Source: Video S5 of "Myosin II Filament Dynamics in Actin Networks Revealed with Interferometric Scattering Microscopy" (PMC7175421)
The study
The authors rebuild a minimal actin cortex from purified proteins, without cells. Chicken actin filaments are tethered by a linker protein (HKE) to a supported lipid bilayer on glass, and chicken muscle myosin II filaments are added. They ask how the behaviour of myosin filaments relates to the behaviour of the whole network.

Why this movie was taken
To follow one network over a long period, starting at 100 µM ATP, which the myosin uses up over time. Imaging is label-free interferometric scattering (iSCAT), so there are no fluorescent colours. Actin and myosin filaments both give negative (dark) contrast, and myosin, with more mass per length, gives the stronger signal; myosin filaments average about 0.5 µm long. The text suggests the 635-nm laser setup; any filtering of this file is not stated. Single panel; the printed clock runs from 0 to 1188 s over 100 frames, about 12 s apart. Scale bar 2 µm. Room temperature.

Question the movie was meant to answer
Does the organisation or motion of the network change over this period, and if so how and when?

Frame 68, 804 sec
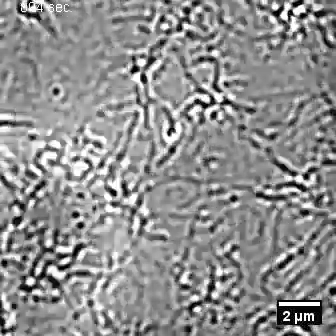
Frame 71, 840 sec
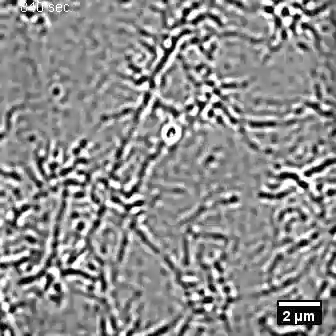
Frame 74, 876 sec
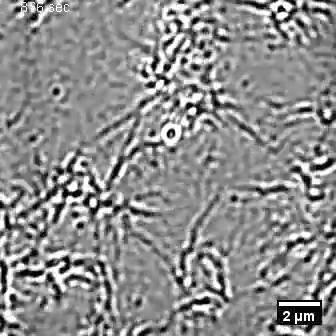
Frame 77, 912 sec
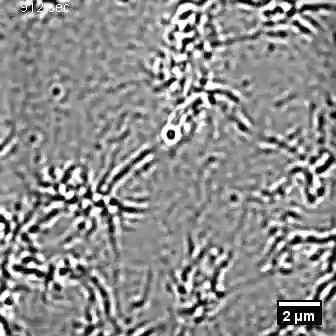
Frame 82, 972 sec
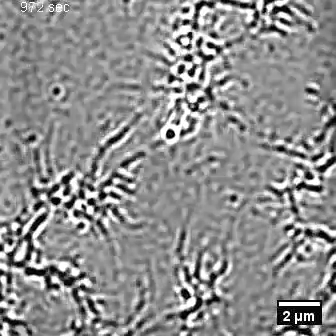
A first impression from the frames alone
A link fails and re-forms along nearly the same path, as if an undecorated actin filament stays behind in the gap. Seen: a broken chain spans this gap at 804 s, breaks by 840 s, returns at about 900 s and gaps again. It shows faintly at 948-960 s, then is bridged from 1068 s and continuous by 1152 s, with beaded pieces in between. Late bridging happens while the rest of the network is nearly still, so large motor-driven transport across the gap is an awkward explanation. Inference: one thin actin filament, near the detection limit, persists as a template that myosin or further actin decorates, loses and redecorates. The network would then keep a structural memory that contrast alone hides. Alternatives: new filaments steered by the same two arms, or height changes moving a continuous filament in and out of visible contrast.

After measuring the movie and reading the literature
Broken actin link re-forms without a lasting template
In a motor-driven actin network running out of fuel, one broken connection between two clumps closes again, but the gap looks empty for about a minute beforehand and closes by one arm extending and a drifting piece joining, so a lasting hidden filament is not needed.

Missing tests first. There is one link in one field, no raw or two-colour data exist, frames are 12 s apart, and paths between other arm pairs were not compared. None of the three other movies opened could show a repeat.

In this purified cortex, myosin gathers actin into clumps as ATP runs down. The first reader saw a link between two clumps break and return, and proposed that a faint bare actin filament stayed behind as a template.

The break and return are real. The gap is open at 972-1032 s and measures about 1 um; it is closed to 0.1 um or less from 1092 s, apart from 0.13 um in one frame. Nearly the same path is true only loosely. Crossings at 804-852 s lie 0.3-0.7 um from the final line. Later ones are closer than most random paths, but a straight chord does as well.

The lasting template is not supported. The supplement lists this experiment as 445 nm, where bare actin has about half the contrast of myosin and stands well above the bilayer. The averaged open gap looks like empty membrane (rank 0.58), while an added line as deep as the median early network line ranks 0.00. Against this, two single open-gap frames rank 0.08-0.09, a line of depth 20 would be only marginally detected, and the depth of one filament in this display is not calibrated.

What is seen is refilling. The left tip holds still, then advances in two steps of about 0.5 um from 1068 to 1092 s while the right tip barely moves. A thin faint line at 1056 s precedes the first step, so a filament may arrive and then thicken within tens of seconds; that is template-like, but it follows a minute of empty gap. A short dark piece also appears at 1056 s, shifts and turns, and meets the link at 1140 s, where a kinked segment then lies. It did not close the gap, which had closed already, and similar darkening occurs in 2 of 8 control boxes. Whether these additions are actin or myosin is untested.

The source does not discuss this link, although Fig. S2A,B shows the field. Breakage and compaction of membrane-bound actin by myosin at low ATP is known, and the source reports free diffusion of short filaments and merging clusters. What remains is a single worked example of ordinary remodelling, not evidence of structural memory.

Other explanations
1. Bare actin template persisting through the open gap (first reader), about 7%. For: rough path similarity; weak ranks of 0.08-0.09 in f82 and f84; a faint line precedes thickening at f88-89. Against: Table S1 lists this experiment as 445 nm, where bare actin is -0.058 against -0.12 for myosin and +/-0.005 for the decorated bilayer, so it should show; the f82-87 average is empty at a sensitivity that detects depth 37; the crossing moves by up to 0.4-0.7 um at f68-72.
2. A new filament lands or swings into the gap at 1044-1056 s and is then thickened, about 15%. For: the thin line at f89. Against: not separable from arm extension at 12 s sampling.
3. Height or phase change of a continuous filament, about 10%. Not testable in a filtered 8-bit file. Bright patches near the right tip are more simply side lobes of neighbouring arms (inference). Does not by itself explain stepwise tip advance.
4. Fixed spot at about (242,128) pinning the link: dark before and during the gap, but random copies of the link hit a persistent spot 32% of the time. Not evidence either way; could add to any of the above.
5. Drift, repeated frames or display artefact, under 3%: the spot stays within about 3 px in window medians and no two successive frames are identical.

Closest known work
PMC7175421 (source, opened) is nearest: same movie, with network remodelling, cluster merging and diffusing short filaments; what it leaves is only this single description of one link opening and closing. PMC3545444 (Vogel 2013, opened by keyword): myofilaments break membrane-bound actin, drag fragments along the remaining filament and gather them into foci at 0.1-1 uM ATP; same breakage and compaction, but no refilled gap in the passages read. PMC7846802 (opened by keyword): nicking and repair in bundles; differs because it needs polymerising monomer, VASP and non-muscle myosin. PMC3388086 and PMC7616522: search openings only, not opened. Six searches gave no paper on template memory of a broken actomyosin link.

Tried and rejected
Looser null containing arms (gap rank 0.8) replaced by an arm-free null. Pinning by a fixed spot: 32% chance coincidence. Capture of the drifting piece as the cause of closure: rejected, because the gap was closed at f92-95 before it joined. Depth of the moving piece as proof of identity: rejected, 2 of 8 control boxes show as much. A check failed and was rerun as a check. Cannot be run: raw or phase data, two-colour labelling, finer time sampling. Not run: shuffled paths between other arm pairs.

